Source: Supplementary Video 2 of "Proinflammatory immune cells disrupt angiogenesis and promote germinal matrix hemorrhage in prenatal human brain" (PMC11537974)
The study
The authors examine how microglia, macrophages and other immune cells relate to newly forming blood vessels in prenatal human and mouse brain, especially in the ganglionic eminences (the germinal matrix in humans).

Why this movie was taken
It is part of live imaging of immune cells in the lateral ganglionic eminence of E12.5 Cx3cr1+/GFP mouse embryos, with no other treatment stated. The embryo stays attached to the placenta in warm, oxygenated artificial cerebrospinal fluid; the developing skull and cortex are removed to expose the region. Green is GFP in Cx3cr1-expressing cells (macrophages/microglia and their precursors). Red is 70 kDa Texas Red dextran, injected through the placenta to label the inside of blood vessels. Two-photon microscopy, single panel, close-up view. The printed clock runs from 00:00 to 25:20 (min:s), with 99 frames, so about 15 s apart. Scale bar 10 µm. Whether each frame is one plane or a projection is not stated.

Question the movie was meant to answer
How do the green cells behave over time in relation to the dextran-filled vessel, and do their position or shape change?

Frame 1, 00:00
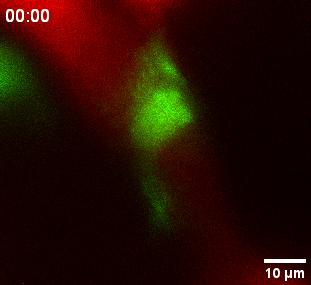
At E12.5 the lateral ganglionic eminence is a germinal zone packed with dividing neural progenitors, and vessels are growing into it while yolk-sac-derived macrophages and microglial precursors colonise it. From other work, these cells are motile, extend processes to sense and engulf material, and often associate with growing vessels. Cx3cr1-driven GFP fills their cytoplasm, so it reports cell shape, but it does not separate microglia from other macrophages. The 70 kDa dextran is large enough to stay mostly in plasma, so it marks the lumen, leaving the endothelial wall unlabelled. The live placental connection is meant to keep blood flowing while the movie tests whether these cells stay put, crawl, reshape or cross the wall.

At the start, one GFP-positive cell lies against or over the vessel, already polarised: a body roughly 15 µm across tapers at one end and trails a thinner, dimmer process from the other, spanning almost 50 µm along the vessel. A second cell sits across the vessel, partly out of view. Dextran is strong upstream or downstream of the main cell but faint beside it, perhaps because the lumen narrows or leaves the focal plane. GFP and dextran overlap at the cell's flank, but one optical view cannot say whether it is inside, outside or crossing the wall.

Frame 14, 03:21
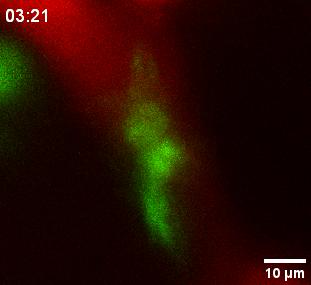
The main cell is pouring its cytoplasm forward into the process, so that process now looks like the leading end rather than the trailing one described earlier. The process fills with GFP first and thickens while the body is still compact. By about 01:30 the body has shrunk, and from about 02:20 a second lobe bulges out below it and brightens as the original lobe dims. The bulk of the cell has shifted roughly 10 µm along the vessel, whereas the process tip has advanced only a few micrometres, and the opposite end has narrowed and begun to retract.

This looks like amoeboid movement, probably actomyosin contraction at the rear driving contents through a narrow waist. The waist could be the nucleus squeezing past an obstacle or through the vessel wall, but the wall is unlabelled. Dextran now shows along the flank the body vacated and has dimmed where the new lobe bulges, so the cell may be displacing plasma or indenting the vessel; tilting out of focus could also contribute. The neighbouring cell stays put.

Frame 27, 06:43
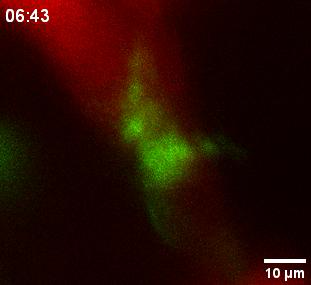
The main cell has stopped feeding its lower process and is redirecting its cytoplasm sideways. The lower process pinches down by 04:23 and then drains, while the middle lobe swells almost in place, so that process was a temporary protrusion, not the committed leading end I proposed. From about 04:23, as the lower process pinches, a faint fan begins to fill beyond the dextran's far flank; it is forked by 05:10, and by 06:43 it has consolidated into a thin process about 12 µm long, joined to the body by a narrow neck. Such trial and consolidation probably reflects competing actin-driven protrusions.

The neck at the lumen's edge would fit a protrusion through the endothelial wall, but a cell outside the vessel wrapping over it would look similar. A small bright knob also grows on the opposite flank.

The neighbour is now moving: it puts out a short-lived ring-like protrusion at 04:23, resembling a ruffle or engulfing cup, though no cargo is visible. Its body then shifts roughly 20 µm along the vessel and dims, probably leaving focus. From about 05:10 a very faint, diffuse GFP haze also shows over the dim vessel segment beyond the lower process, probably another cell out of focus.

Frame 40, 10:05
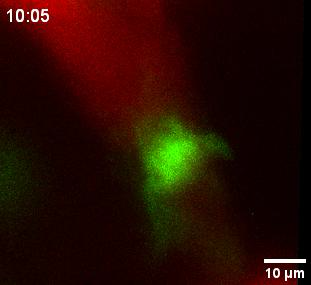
The main cell pulls in its old rear and gathers into a compact body anchored by two arms. The tail along the dextran-bright segment persists until about 07:30, then collapses within roughly 30 s as the small knob merges with the body, shortening the visible cell there by about 10-14 µm. So the knob was probably cytoplasm draining from the tail, not a new protrusion. A faint thread still marks the tail's path at 09:49, as a retraction fibre would. The body then brightens, as expected if contents were drawn in by rear contraction and detachment, though a change in focal depth could contribute.

The side process thickens by 08:16 and its narrow neck fills with GFP, but its reach shortens by a few micrometres and it later thins. The body shifts only 2-3 µm, so the cell has not followed this arm. The lower process pinches again at 08:16, then rejoins and broadens, so I wrote it off too early. Two competing protrusions probably hold the cell in place. Dextran remains dim beside it, leaving its side of the wall unresolved; the neighbour stays faint.

The diffuse GFP haze over the dim vessel segment brightens and, from about 08:32, moves roughly 8 µm along the vessel toward the main cell. That steady approach suggests a second GFP-positive cell, or an out-of-plane part of this one.

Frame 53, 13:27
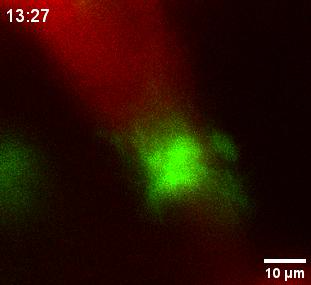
The main cell is switching its investment from the lower process to a second route across the vessel's far flank. By 10:36 the first side arm has lost its visible link to the body, while a separate GFP patch appears below it. A thin bridge joins the body to this new region by 11:22 and widens by 13:27 into a faint, slanting arm roughly 10-15 µm long. The diffuse GFP haze that was approaching along the dim vessel segment arrives over the same interval: it travels another 10 µm or so, at about 6 µm per minute, and by 11:53 has merged with the base of this arm. The second arm may therefore include another cell, or an out-of-plane part of this one, rather than only a fresh protrusion.

The lower process briefly brightens and curves, then shortens by about 7 µm after 11:53 as the body brightens, consistent with its contents being drawn back in. The first arm persists as an island, probably connected out of plane, though a shed fragment is possible. Together, the patches could be parts of one curved sheet around an unlabelled structure. The body shifts only 2-3 µm, so it has not crossed with its protrusions. A thin process also appears on the opposite flank. The brief broadening at 12:56 coincides with tissue motion, which may also help explain the neighbour's brightening.

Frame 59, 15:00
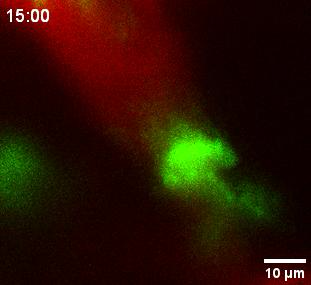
The main cell now commits across the vessel's far flank, with its body beginning to follow its arms. The isolated first-arm patch brightens from about 13:58, and by 14:44 a broad, GFP-rich bridge joins it to the body. It was therefore probably attached out of plane all along, making a shed fragment unlikely, and the first route was not abandoned as I suggested. The second arm lengthens by roughly 8 µm and gains a bright, beaded connection, leaving a dark notch between the arms, perhaps an unlabelled cell or wall being straddled. A diffuse GFP skirt also spreads from this arm back over the dim vessel segment, where the earlier haze had been, so the same out-of-focus material is probably returning to view.

Meanwhile, the old lower process is absorbed, the thin opposite-flank process fades, and the body's trailing side pulls in several micrometres. The brightest mass shifts about 4 µm toward the arms, consistent with rear contraction feeding two attached fronts. This fits crossing or wrapping around the vessel; the unlabelled wall still prevents a choice.

Faint GFP patches also appear over the dextran-bright segment from about 14:13, possibly another cell entering focus. The neighbour stays put.

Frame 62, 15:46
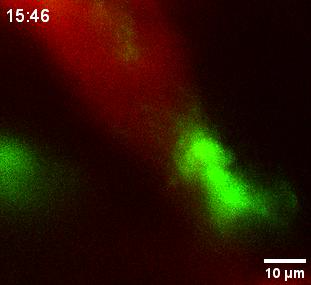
The main cell resolves the contest between its two arms by driving its contents into the second. The connecting strand fills with GFP by 15:31, and by 15:46 a bright new lobe lies about 12 µm from the remaining body, giving an hourglass with a waist roughly 5 µm wide. The first arm's hook collapses to a shoulder, and the trailing side pulls in 3-4 µm. Rear contraction probably pushes cytoplasm through the neck while a thin, faint veil spreads ahead of the new lobe, extending its reach several micrometres. This repeats the earlier pouring movement, but faster. The waist would fit passage through a wall pore or another tight gap, but neither the wall nor the nucleus is labelled.

The site of the old lower process stays empty of GFP, so that protrusion really was absorbed. The diffuse skirt under the second arm begins to fade as the new lobe fills, as expected if it is part of this cell being drawn in.

Over the dextran-bright segment, a faint GFP patch advances about 5 µm toward the main cell, far too slowly for free transport in flowing blood; a crawling second cell is likely. The neighbour stays put.

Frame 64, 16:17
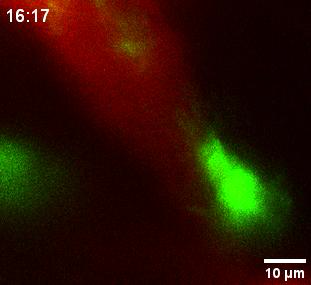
The main cell completes the pour: its rear lobe empties through the waist, and most of its cytoplasm now lies beyond the dextran's flank. By 16:02 the rear lobe has dimmed and the waist has widened into one continuous column; by 16:17 the front is a compact body about 10 µm wide, trailed by a short taper. The rear margin pulls in roughly 6 µm in 30 s while the front veil gains no ground, so the cell is filling territory it already held, as expected from rear contraction behind an anchored front. Faint strands left behind resemble retraction fibres still adhering to the vessel side.

The rapid widening suggests that the bulkiest contents, perhaps the nucleus, have cleared a tight spot. That fits exit from the vessel, but sliding around its outside remains possible.

Over the dextran-bright segment, the second GFP patch spreads and brightens without clear further advance, and another faint patch appears nearby. The neighbour stays put.

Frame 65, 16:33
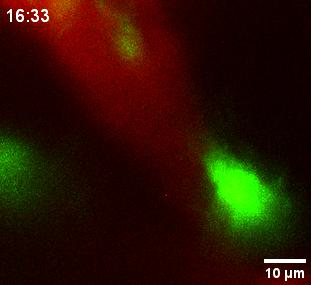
The main cell finishes hauling in its rear and rounds up beyond the dextran's flank, turning from pouring to consolidation. Its tapered tail shortens by about 3 µm in 15 s and merges into the body, which broadens into a compact oval as the waist disappears. The faint strands along the vessel side largely fade, consistent with retraction fibres releasing, though they could have left focus. GFP thickens within the base of the front veil, but the veil's outer edge barely advances, so rear contraction is probably still refilling held ground faster than actin extends the front. Losing the waist fits a cell freed from a constriction, but does not show that the constriction was the vessel wall.

Over the dextran-bright segment, the second GFP patch gathers from a ragged spread into a smoother oval roughly 10 µm long without advancing. This active-looking reshaping favours a living cell, although a focal shift could contribute; overlap alone cannot place it inside the lumen. The neighbour stays put.

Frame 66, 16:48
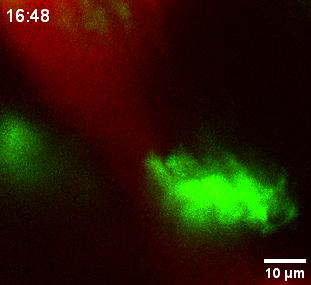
The tissue itself has lurched, so little of the main cell's apparent change can be credited to its own motility. The vessel's flank moves about 8 µm sideways, while the neighbour and the GFP patches over the dextran shift roughly 5-6 µm along the vessel, faster than their earlier crawling. The main cell seems to spread from a compact oval to about 35 µm across, but its repeated, scalloped edges suggest motion during the scan smeared or duplicated it.

Two finger-like extensions now reach back to the dextran's flank, so the cell probably still touches the vessel, and the strands I read as released may only have left focus. At the opposite end, a thin GFP rim encloses a dark gap, possibly a curled ruffle or cup, though no cargo is visible.

The oval over the dextran is replaced by several fainter patches, weakening my reading of its reshaping as active. Whether the main cell crossed the wall remains open.

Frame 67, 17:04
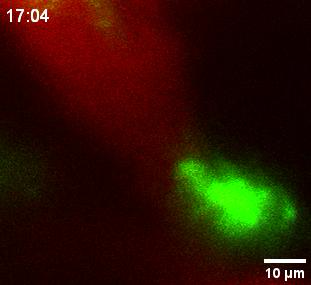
The tissue is still settling after its lurch, and the main cell emerges as a compact body about 14 µm across that keeps one arm back to the vessel. Its scalloped edges are gone, so most of the sudden spreading at 16:48 was motion, and the two finger-like extensions I described may have been one arm imaged twice. That arm ends in a GFP-filled knob at the dextran's flank. The flank, the knob and the vessel-facing side of the body all swing back together by roughly 7-10 µm, as the whole field recovers, so their shared movement does not show that the arm is attached. The arm could still be a rear held by adhesion or lodged in a gap, but the wall is unlabelled.

At the far end, the rim has been replaced by a small bright spot, so an engulfing cup is now less likely.

The neighbour shifts and dims sharply while the dextran profile stays about 5 µm wider on one side than before the lurch, suggesting a new focal depth rather than cell migration. The arm may therefore have been present but out of focus at 16:33.

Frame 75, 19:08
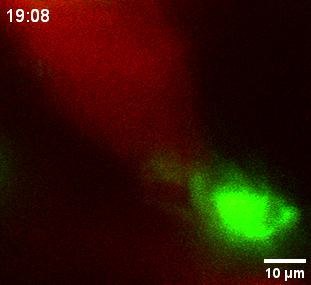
The main cell is weakening its last visible hold on the vessel while its far end stays anchored and gains cytoplasm. The knob of the vessel-side arm dims steadily from about 17:50, and by 19:08 only a thin, faint rim remains. The body shifts about 4-5 µm and becomes more compact, probably because rear contraction is drawing in the arm. It has not clearly detached.

The far-end spot brightens by 17:50 and joins the body, partly enclosing a dark gap of a few micrometres. I discounted a curled ruffle or cup too soon, but no cargo is visible.

As the knob dissolves, a faint GFP haze spreads from its base onto the dextran's tapering end: it touches the arm at 18:37, reaches about 10 µm from it by 18:52, and has a dark line separating it from the rim by 19:08. The dextran does not jump meanwhile, so this looks like a thin, vessel-facing sheet of the main cell or a second cell meeting it, rather than the tissue moving. The GFP patch over the dextran-bright segment had already been fading since 17:35, and the neighbour slips gradually from view, which fits slow focal drift or cells moving in depth. A faint speck also appears on the opposite vessel margin at 18:37. The wall remains unresolved.

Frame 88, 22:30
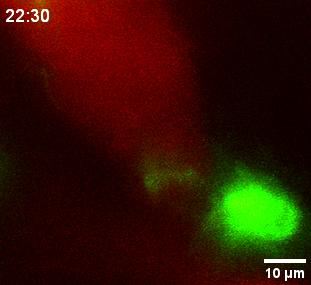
The main cell lets go of its last visible tie to the vessel and settles beyond it, putting its cytoplasm into the far end. The vessel-side rim thins through 20:41 and is gone by 21:28, and a fainter strand beside it fades over the same period, leaving a gap of roughly 5 µm between the compact body and the dextran's edge. The dextran profile stays similar, so retraction is likelier than lost focus, though a thin tether could remain unseen.

The far-end spot swells into a broad lobe, yet its tip advances only 1-2 µm. A narrow GFP-poor cleft separates lobe and body at 20:41, fills by 21:28, reopens at 21:43-21:59 and largely closes by 22:30. This could be a ruffle folding back repeatedly or bleb-like flow past a cortical barrier; with no visible cargo or lasting vacuole, engulfment has little support.

The patch at the dextran's tapering end persists and reshapes into a hooked, knobbed strand about 13 µm long. It outlives the rim it first touched and keeps reshaping, so it is either a second cell that had been in contact or a piece of the main cell whose link lies out of plane. The speck on the opposite vessel margin lasts and becomes a fine thread. Over the dextran-bright segment a GFP patch returns at about 19:39 and is gone again by 20:26. The wall is still unlabelled, so completed crossing remains an inference.

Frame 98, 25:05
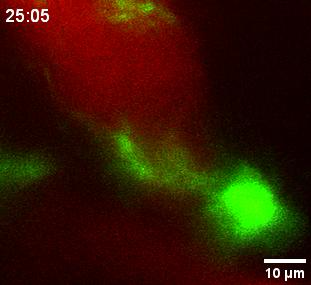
The main cell reverses its investment: it withdraws the far-end lobe and briefly probes back toward the vessel. The lobe merges with the body by 23:16, and by 23:47 an arm about 10 µm long reaches back on the vessel-facing side. By 24:18 this arm is thick and GFP-filled but roughly 5 µm shorter, and the body has moved about 2 µm into it; then it is drawn in, leaving a compact body about 14 µm wide. Contraction probably collapses a weakly anchored protrusion, so the cell is exploring rather than migrating steadily away.

The hooked strand at the dextran's tapering end grows and reorganises into two limbs by 24:18, then a bright rod about 12 µm long hugging the vessel margin. By 25:05 its upper end runs into the fine thread that has lain farther along the same margin, so the two probably belong to one long, flattened structure. This favours a living second cell, probably perivascular, over a fragment. From 24:34 GFP also fills the gap to the main body, so my reading of complete release may have been premature, although overlap is possible.

The neighbour regains a tapered process, and another GFP patch appears over the dextran, by movement or refocusing.

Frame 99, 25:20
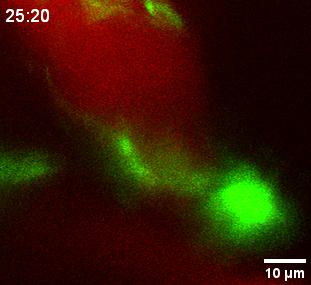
The main cell is pausing as a compact body beyond the dextran's flank: it changes by only about 1 µm in 15 s and sends out no new arm, so its last vessel-facing probe leads to no return. The faint GFP bridge to the rod-shaped strand persists, making a chance flicker less likely, but it still cannot separate a true contact from overlap. The rod and its thread keep hugging the vessel margin, as expected for a perivascular cell.

Over the dextran-bright segment, the ragged GFP patch resolves into two pieces, one a sharper, elongated form about 10 µm long. The rest of the field barely moves, so a whole-tissue lurch is unlikely; one cell reshaping, two cells parting or a local focal change all remain possible.

Over the movie, the main cell has gone from lying along the vessel to sitting beside it by repeated probing, pouring and rear retraction. That fits crossing the wall, but with the endothelium unlabelled, crawling around the outside is not excluded.

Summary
Cx3cr1-GFP cells here move by extending several arms, then contracting the rear to pour cytoplasm into one; the mechanism is inferred, since actomyosin was not imaged. At 00:00 the main cell lies along or over the vessel. It pours into a lower process by 03:21, then stalls from about 04:23 to 13:27 while the lower process competes with arms crossing the dextran's far flank. During the stall a diffuse GFP-positive mass moves roughly 15-20 µm along the dim vessel segment and merges with the base of the second arm by 11:53. A bridge to the arms thickens by 14:44. At 15:46 the cell is an hourglass with a waist of about 5 µm, and by 16:17 most of its contents lie beyond the flank. Tissue lurches near 16:48 and settles at a different focal depth, exaggerating some changes. The cell then stays nearly in place, its vessel-side arm fading by 21:28. It withdraws a far-end lobe and briefly probes back at 23:47-24:18, ending compact. Another GFP-positive structure, which first appears touching that arm at 18:37, reshapes along the vessel margin, and a faint bridge links it to the main cell at 25:20.

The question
The movie answers this partly. Position and shape clearly change: the main cell goes from an elongated form overlapping the vessel (00:00), through a many-armed stage (13:27) and an hourglass (15:46), to a compact body beyond the dextran's flank (16:17, 25:20). Its body shifts about 30 µm overall, including some tissue motion; the fastest step, between 15:00 and 16:17, is not explained by the later lurch. Total GFP in view rises by about two-thirds from 02:04 to 15:00 while dextran rises by only about 15%, so the cell probably also moves in depth, toward the focal plane, though the merging mass may add to it. The sequence fits a cell crossing the vessel wall outward, but it does not prove this. The endothelium is unlabelled and depth is unknown, so crawling around the outside remains possible. In mouse embryos, trafficking pre-macrophages in blood are spherical and are more than 90% fewer at E12.5 than at their peak, while mature yolk-sac macrophages can extend dendrites into the lumen (PMC5758709); a cell outside the wall with arms through or over it is therefore a serious alternative. The neighbour's movements are confounded by focus and tissue shifts.

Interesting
First, long probing ends in a rapid pour through a narrow waist. The nucleus may be the bulky cargo that limits passage, through the wall or another gap. I am confident of the stall and pour, but not of the cause. Nuclear and endothelial labels in volume imaging, plus myosin II or ROCK inhibition, would test it.

Second, dextran is slightly lower where GFP is bright and recovers there as the GFP leaves, so the cell may displace a little plasma. But it does not seem to plug the vessel: the dim segment beside and beyond it keeps about 40% of the bright segment's dextran at 00:00 and still at 16:17, after the cell has left. GFP spill into the dextran channel and focus limit confidence. Red-cell line scans and endothelial labelling, before and after departure, would help.

Third, the strand on the vessel margin forms a rod, joins a thread that had lain along that margin since 18:37, and has an apparent bridge to the main cell by 25:20. It could be a perivascular cell in contact, a part of the main cell, or material left behind. Its growth and reshaping moderately favour a cell. Photoconverting the main cell or mosaic multicolour labelling would distinguish these.

